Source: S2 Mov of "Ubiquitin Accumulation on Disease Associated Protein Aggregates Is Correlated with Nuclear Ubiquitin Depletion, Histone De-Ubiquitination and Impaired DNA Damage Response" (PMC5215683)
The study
The authors express aggregating proteins (a polyglutamine huntingtin fragment or a mutant firefly luciferase) in cultured cells and use live imaging and antibody staining to examine ubiquitin, histone ubiquitination and the response to DNA damage.

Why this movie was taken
It is a control for the fluorescent ubiquitin reporter, with no aggregating protein mentioned. Cells stably express YFP-UbiΔG75,76, ubiquitin with an N-terminal YFP tag that lacks its two C-terminal glycines, through which ubiquitin is normally attached to other proteins. A companion movie shows YFP-tagged wild-type ubiquitin. Single panel; green is the YFP fusion, and there is no separate DNA or membrane marker. Laser scanning microscope (LSM5, Zeiss), one frame every 5 min, 13 frames, printed clock 0 to 60 min. No scale bar is given. The cell line is not stated for this movie; the paper's main YFP-ubiquitin line is human U2OS osteosarcoma, so U2OS is likely but unsure.

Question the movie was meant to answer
Where in the cell is this ubiquitin mutant found over time, including relative to the nucleus and chromosomes?

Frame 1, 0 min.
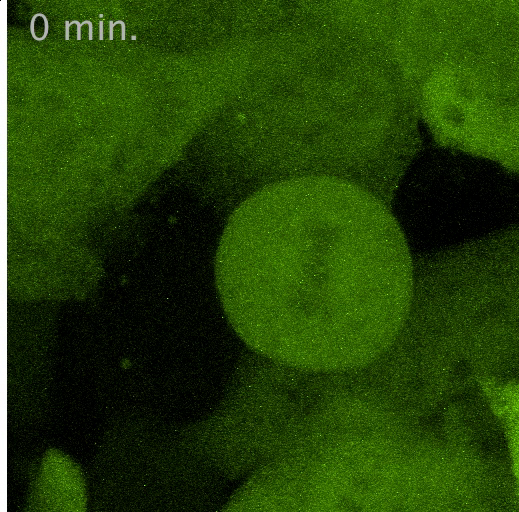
Ubiquitin normally cycles between a free pool and a conjugated pool: E1, E2 and E3 enzymes join its C-terminal glycine to lysines on target proteins, and deubiquitinases release it. In interphase nuclei, histones, especially H2A, hold much of the conjugated ubiquitin. Other work shows that H2A loses it as chromosomes condense and regains it as cells leave mitosis. YFP-UbiΔG75,76 lacks the glycines needed for attachment, so it should report where unattached ubiquitin goes, by diffusion or non-covalent binding. Comparing it with wild-type ubiquitin tests whether any enrichment on chromatin requires conjugation.

The central cell is in mitosis, most likely at metaphase. It has rounded up among flatter neighbours, and its YFP-UbiΔG75,76 spreads almost evenly to a smooth cell edge, with no nuclear boundary. Across its middle lies an irregular, slightly depleted band, probably the chromosome plate seen nearly edge-on; with no DNA marker, that identity rests on its shape and position. The mutant therefore shows no enrichment on the presumed chromosomes and seems partly excluded from them, as expected for a soluble protein kept out of dense chromatin. The rounded cell's stronger signal than its immediate neighbours may simply reflect its greater thickness or its expression level. If it enters anaphase, this band should split in two.

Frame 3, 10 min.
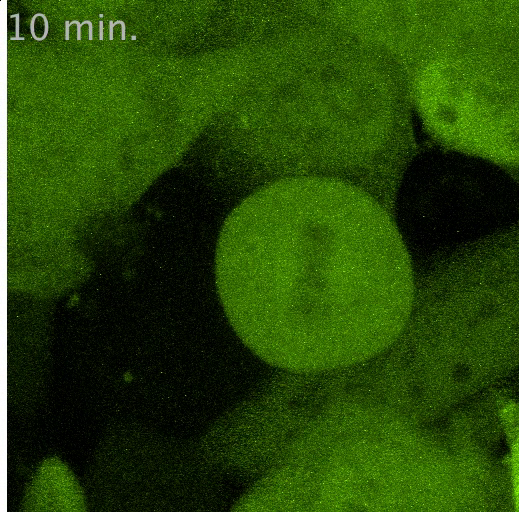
The mitotic cell is still in metaphase. The presumed chromosome plate remains a single band across the middle at 5 and 10 min, with no gap opening along it, and the cell stays round with no furrow. In other work, the spindle checkpoint restrains the APC/C, the ubiquitin ligase that triggers anaphase, until every kinetochore is properly attached; this cell may still be waiting on that step, though the movie does not report attachment or APC/C activity.

YFP-UbiΔG75,76 stays depleted along the band, about 15% below the peripheral cytoplasm. It is also about 10% stronger in a zone on each side of the plate, where the half-spindles should lie. A small soluble protein crosses a cell in seconds, so a pattern lasting minutes is a steady state. The condensed chromatin probably leaves the mutant little room and few binding sites. Conversely, the spindle region may offer extra room because organelles are kept out: in worm oocytes, inert tetrameric GFP concentrates in the nuclear and spindle volume, probably through such volume exclusion (PMC11222656). Non-covalent binding to spindle proteins is an alternative. Unattached ubiquitin shows no build-up on the presumed chromosomes themselves.

The flatter neighbours keep moving; one strongly expressing neighbour draws its edge back, a sign of ordinary motility around the rounded cell.

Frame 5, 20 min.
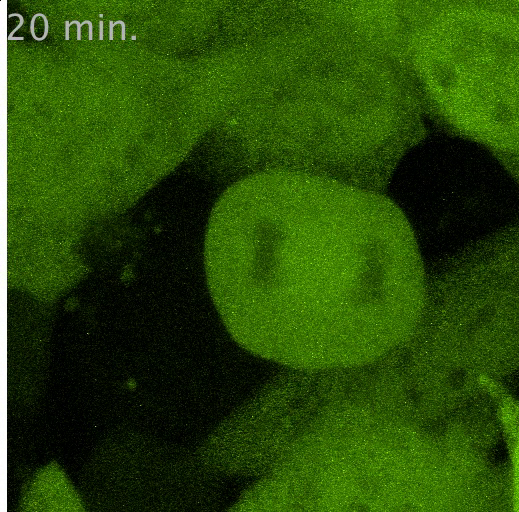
The cell has entered anaphase: the single band has become two parallel depleted bands, separated by about half the cell's width. This confirms the prediction that the band was the chromosome plate. At 15 min the plate was faint and spread out, either beginning to part or tilted out of focus, so most of the separation fits within about 5 min. The cell has also lengthened slightly along the division axis, as expected if the spindle is elongating, but no clear furrow has formed.

In other work, APC/C ubiquitinates securin and cyclin B, freeing separase to cut cohesin. Endogenous ubiquitin presumably does this here, so the unconjugatable mutant evidently did not block it.

YFP-UbiΔG75,76 is depleted by about a quarter on both chromosome sets, more distinctly than on the metaphase plate. A better edge-on view could explain that. Tighter anaphase packing is also possible, but studies disagree: electron microscopy finds chromatin density about constant from metaphase into early anaphase, while earlier light microscopy placed peak compaction in late anaphase (both in PMC11346515). Between the sets, the mutant fills a broad interzone about 15-20% more strongly than the polar and lateral cytoplasm. It has no visible fibres, so it may be soluble protein in a region from which chromosomes and organelles have been cleared; binding to midzone proteins remains possible.

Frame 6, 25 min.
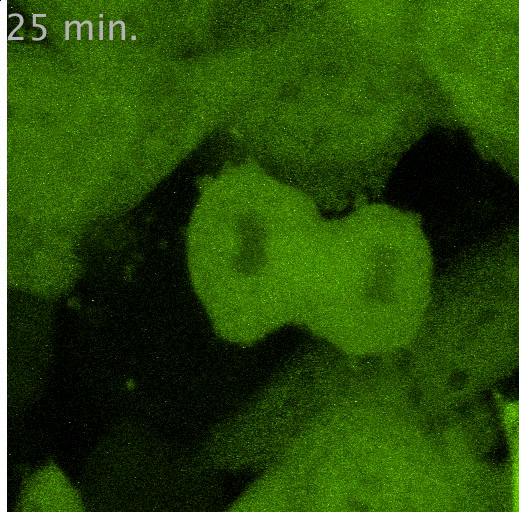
The cell has begun cytokinesis. A furrow has cut in from both sides between the two chromosome sets, narrowing the middle to a little over half its earlier width within 5 min. In other animal cells, the anaphase spindle midzone activates RhoA at the equator, and an actomyosin ring then constricts there; this is probably the machinery at work here, although it is unlabelled. The chromosome sets have moved about a fifth farther apart as the cell lengthened, consistent with continued spindle elongation. Small bumps on the surface, near one pole and beside the furrow, may be blebs that relieve pressure as the cortex contracts.

YFP-UbiΔG75,76 remains depleted on both sets. It is still about 15-20% stronger throughout the interzone, which now fills the open bridge, than in the polar cytoplasm. The excess is broad and has no line at the furrow or fibres along the midzone, so it fits soluble protein in organelle-poor cytoplasm better than recruitment to the ring, though binding to midzone proteins cannot be excluded. The fainter depletion in one set could be focus or early decondensation. No nuclear outline is visible yet, so whether the mutant enters the new nuclei remains open.

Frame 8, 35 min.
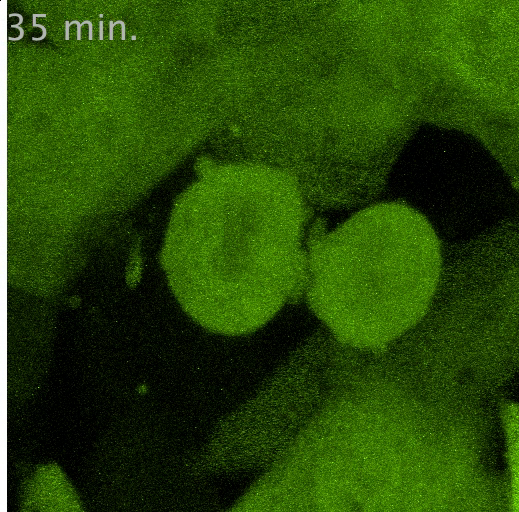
The cell has almost completed furrow ingression, leaving two rounded daughters. By 30 min the ring had closed the middle to a narrow neck, and by 35 min the daughters press together across a dim seam, with small blebs beside it. Ingression therefore took roughly 10 min. A thin cytoplasmic bridge probably persists, since in other cells abscission often comes an hour or more later; this plane cannot show whether the cytoplasm is still continuous.

The chromosome sets have stopped moving apart, as expected in telophase. In the left daughter the depleted zone has grown somewhat larger and shallower, and in the right daughter it has shrunk to a faint trace. The chromatin is probably decondensing and readmitting YFP-UbiΔG75,76, although a focus difference may exaggerate the contrast between daughters. The interzone excess of anaphase has broken up as well: at 30 min each daughter kept a stronger patch between its chromosomes and the neck, and by 35 min only weak remnants are left, as expected if that cytoplasm mixes with the rest. In other work, H2A regains ubiquitin around this stage. Here the mutant only moves back toward the cytoplasmic level on the chromatin, without enrichment, as expected if it cannot be conjugated to histones. No nuclear boundary is clear yet.

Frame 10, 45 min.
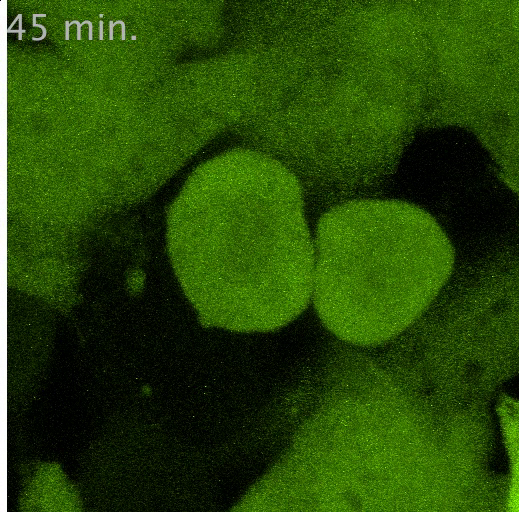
Both daughters are leaving mitosis, and their chromatin is probably decondensing. In the left daughter, the depleted zone was a narrow band at 35 min, broader and softer at 40 min, and by 45 min a rounder patch about 15% below the cytoplasm. Widening while growing shallower is what one expects if the same chromatin spreads through a larger volume, so it favours real loosening over a focus shift alone. The right daughter keeps a smaller, fainter depleted patch in its middle through 45 min.

In other cells the nuclear envelope has re-formed by this time after anaphase. Free YFP-tagged ubiquitin is only about 35 kDa, small enough to diffuse through nuclear pores (proteins up to about 50 kDa pass; PMC1613237), so a new envelope need not give a sharp boundary. The depleted patches probably mark the forming nuclei: the mutant occupies them but is somewhat sparser there than in the cytoplasm, with no enrichment, as expected without conjugation to histones.

The blebs beside the furrow have disappeared, suggesting the cortex is relaxing. The daughters now have smoother edges and slightly less circular outlines, the left with a small corner at its edge, perhaps early respreading. They still touch along a narrow seam, and abscission cannot be judged.

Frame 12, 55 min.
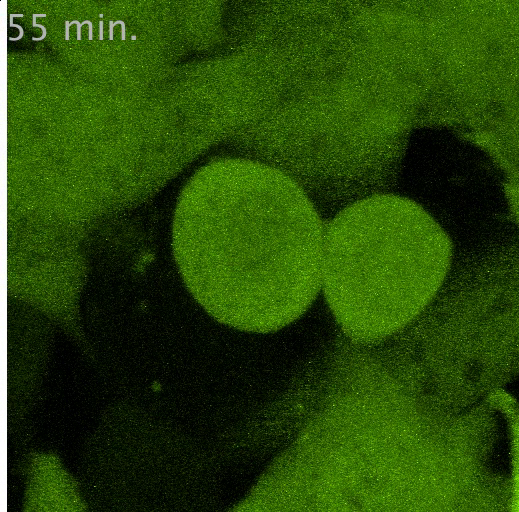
The daughters are continuing their return to interphase, and the chromatin in the left one is probably still loosening. Its depleted zone has become a rounded patch about half as long as the cell, still about 12% below the surrounding cytoplasm at 55 min. The patch keeps widening but now fills only slowly. Its size and rounder shape suggest the new nucleus rather than compact chromosomes, though no envelope is marked. YFP-UbiΔG75,76 is therefore present there but has not reached the cytoplasmic level; chromatin and other nuclear contents may still take up part of the volume. The right daughter's fainter patch could still be made out at 50 min and is gone by 55 min, either because its nucleus has evened out or because this plane no longer crosses it well. In neither daughter does the mutant overshoot where the chromosomes were, as expected if it cannot be fixed to histones.

The left daughter's earlier corner has smoothed out. A separate small pointed bump appeared on its underside at 50 min and was gone by 55 min, more like late blebs or brief protrusions than respreading, so the cortex has not fully quieted. Both daughters remain rounded and press together along a slightly longer contact, still with no evidence of abscission.

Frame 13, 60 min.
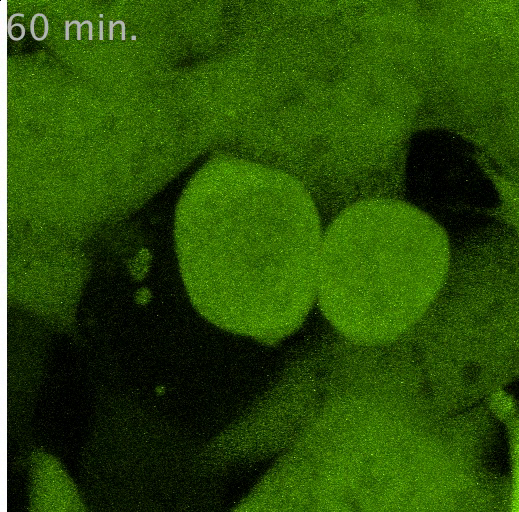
The daughters' cortex is still active as the movie ends, though neither cell has clearly flattened. The left daughter has become more angular and pushed out a small point on its underside, while the right has lost a corner at its far edge and rounded up. As such bumps have come and gone within minutes, these are probably late blebs or brief protrusions rather than sustained respreading.

YFP-UbiΔG75,76 looks even in the right daughter, but in the left a rounded, nucleus-sized patch remains about 11% below the surrounding cytoplasm. It has hardly changed in 5 min, so the level in the probable new nucleus is approaching the cytoplasmic level only slowly, or settling slightly below it. Because so small a protein should cross nuclear pores quickly, the remaining difference more likely reflects space taken by chromatin and other nuclear contents than slow entry. Over the hour the mutant was depleted from condensed chromosomes, strongest between the separating sets in anaphase, and then partly evened out, never concentrating on chromatin. This fits mainly diffusing, unattached ubiquitin and suggests that chromatin enrichment of the wild-type fusion would require conjugation. Abscission remains unresolved.

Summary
Ubiquitin cycles between free and conjugated pools, and conjugation needs its C-terminal glycines. YFP-UbiΔG75,76 lacks them, so it should report where unattached ubiquitin goes by diffusion or non-covalent binding. Here it passed through one division. From 0 to 10 min the rounded cell stayed in metaphase, with the mutant about 15% depleted along the presumed chromosome plate and, by 10 min, about 10% stronger beside it. By 20 min that plate had split into two depleted bands, marking anaphase, and the mutant was 15-20% stronger in the interzone between them than in the rest of the cytoplasm. A furrow, probably driven by an unlabelled actomyosin ring, was cutting in at 25 min, and two daughters were pressed together by 35 min, with blebs beside the furrow. From 35 to 55 min the left daughter's depleted zone widened into a rounded, nucleus-sized patch and grew shallower, probably as chromatin decondensed; it was still about 11% below the cytoplasm at 60 min. The right daughter's fainter patch was lost by 55 min. Both remained rounded and in contact, with abscission unresolved. The mutant evidently did not block anaphase or furrowing.

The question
The movie answers this partly. For mitotic chromosomes the answer is fairly clear: YFP-UbiΔG75,76 fills the cytoplasm and is partly excluded from the chromosomes, most convincingly at 20 min, when the single depleted band of 0 to 10 min has become two. After division it never concentrates on chromatin. For the nucleus the answer is weaker. In the left daughter the probable new nucleus holds slightly less mutant than the cytoplasm, but there is no DNA or envelope marker, and the right daughter and flat neighbours show no clear nuclear outline, so similar nuclear and cytoplasmic levels are likely there but unproven. The companion movie shows the opposite pattern: wild-type YFP-ubiquitin is nearly twice as strong on metaphase and anaphase chromosomes as in the cytoplasm, and about 1.4 to 1.6 times as strong in the daughters' nuclei. The contrast supports conjugation as the cause, although removing the glycines could also alter other interactions, and neither movie says which chromosomal proteins carry ubiquitin.

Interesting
1. The mutant is strongest beside the metaphase plate (10 min) and in the anaphase interzone (20 to 25 min). The pattern is clear in this plane; its cause is not. In worm oocytes, inert tetrameric GFP concentrates in the spindle volume, probably because organelles are excluded (PMC11222656), so this may be room for soluble protein rather than ubiquitin binding. Free YFP imaged alongside an organelle marker would test it.

2. The chromosomes exclude the mutant more distinctly in anaphase (20 min) than in metaphase (0 min). A better edge-on view could explain this. Tighter packing is less secure, since electron microscopy finds chromatin density about constant from metaphase into early anaphase (PMC11346515). Confidence is low. Z-stacks with H2B-mCherry and free YFP would decide, and show whether ubiquitin itself matters.

3. The left daughter keeps its depleted patch after the right has evened out, and its profile is larger from 30 to 60 min. The sisters could differ in volume or timing of decondensation, but a tilted division axis could explain both. The difference in this plane is clear; its biological meaning is doubtful. Three-dimensional imaging of many divisions with a DNA marker would decide.

4. Surface bumps appear near a pole and the furrow at 25 to 35 min, and small points recur at different places until 60 min. They may be blebs releasing cortical pressure. Confidence is moderate early, low for later ones. Faster imaging with actin and membrane markers, plus mild myosin inhibition, would test this.

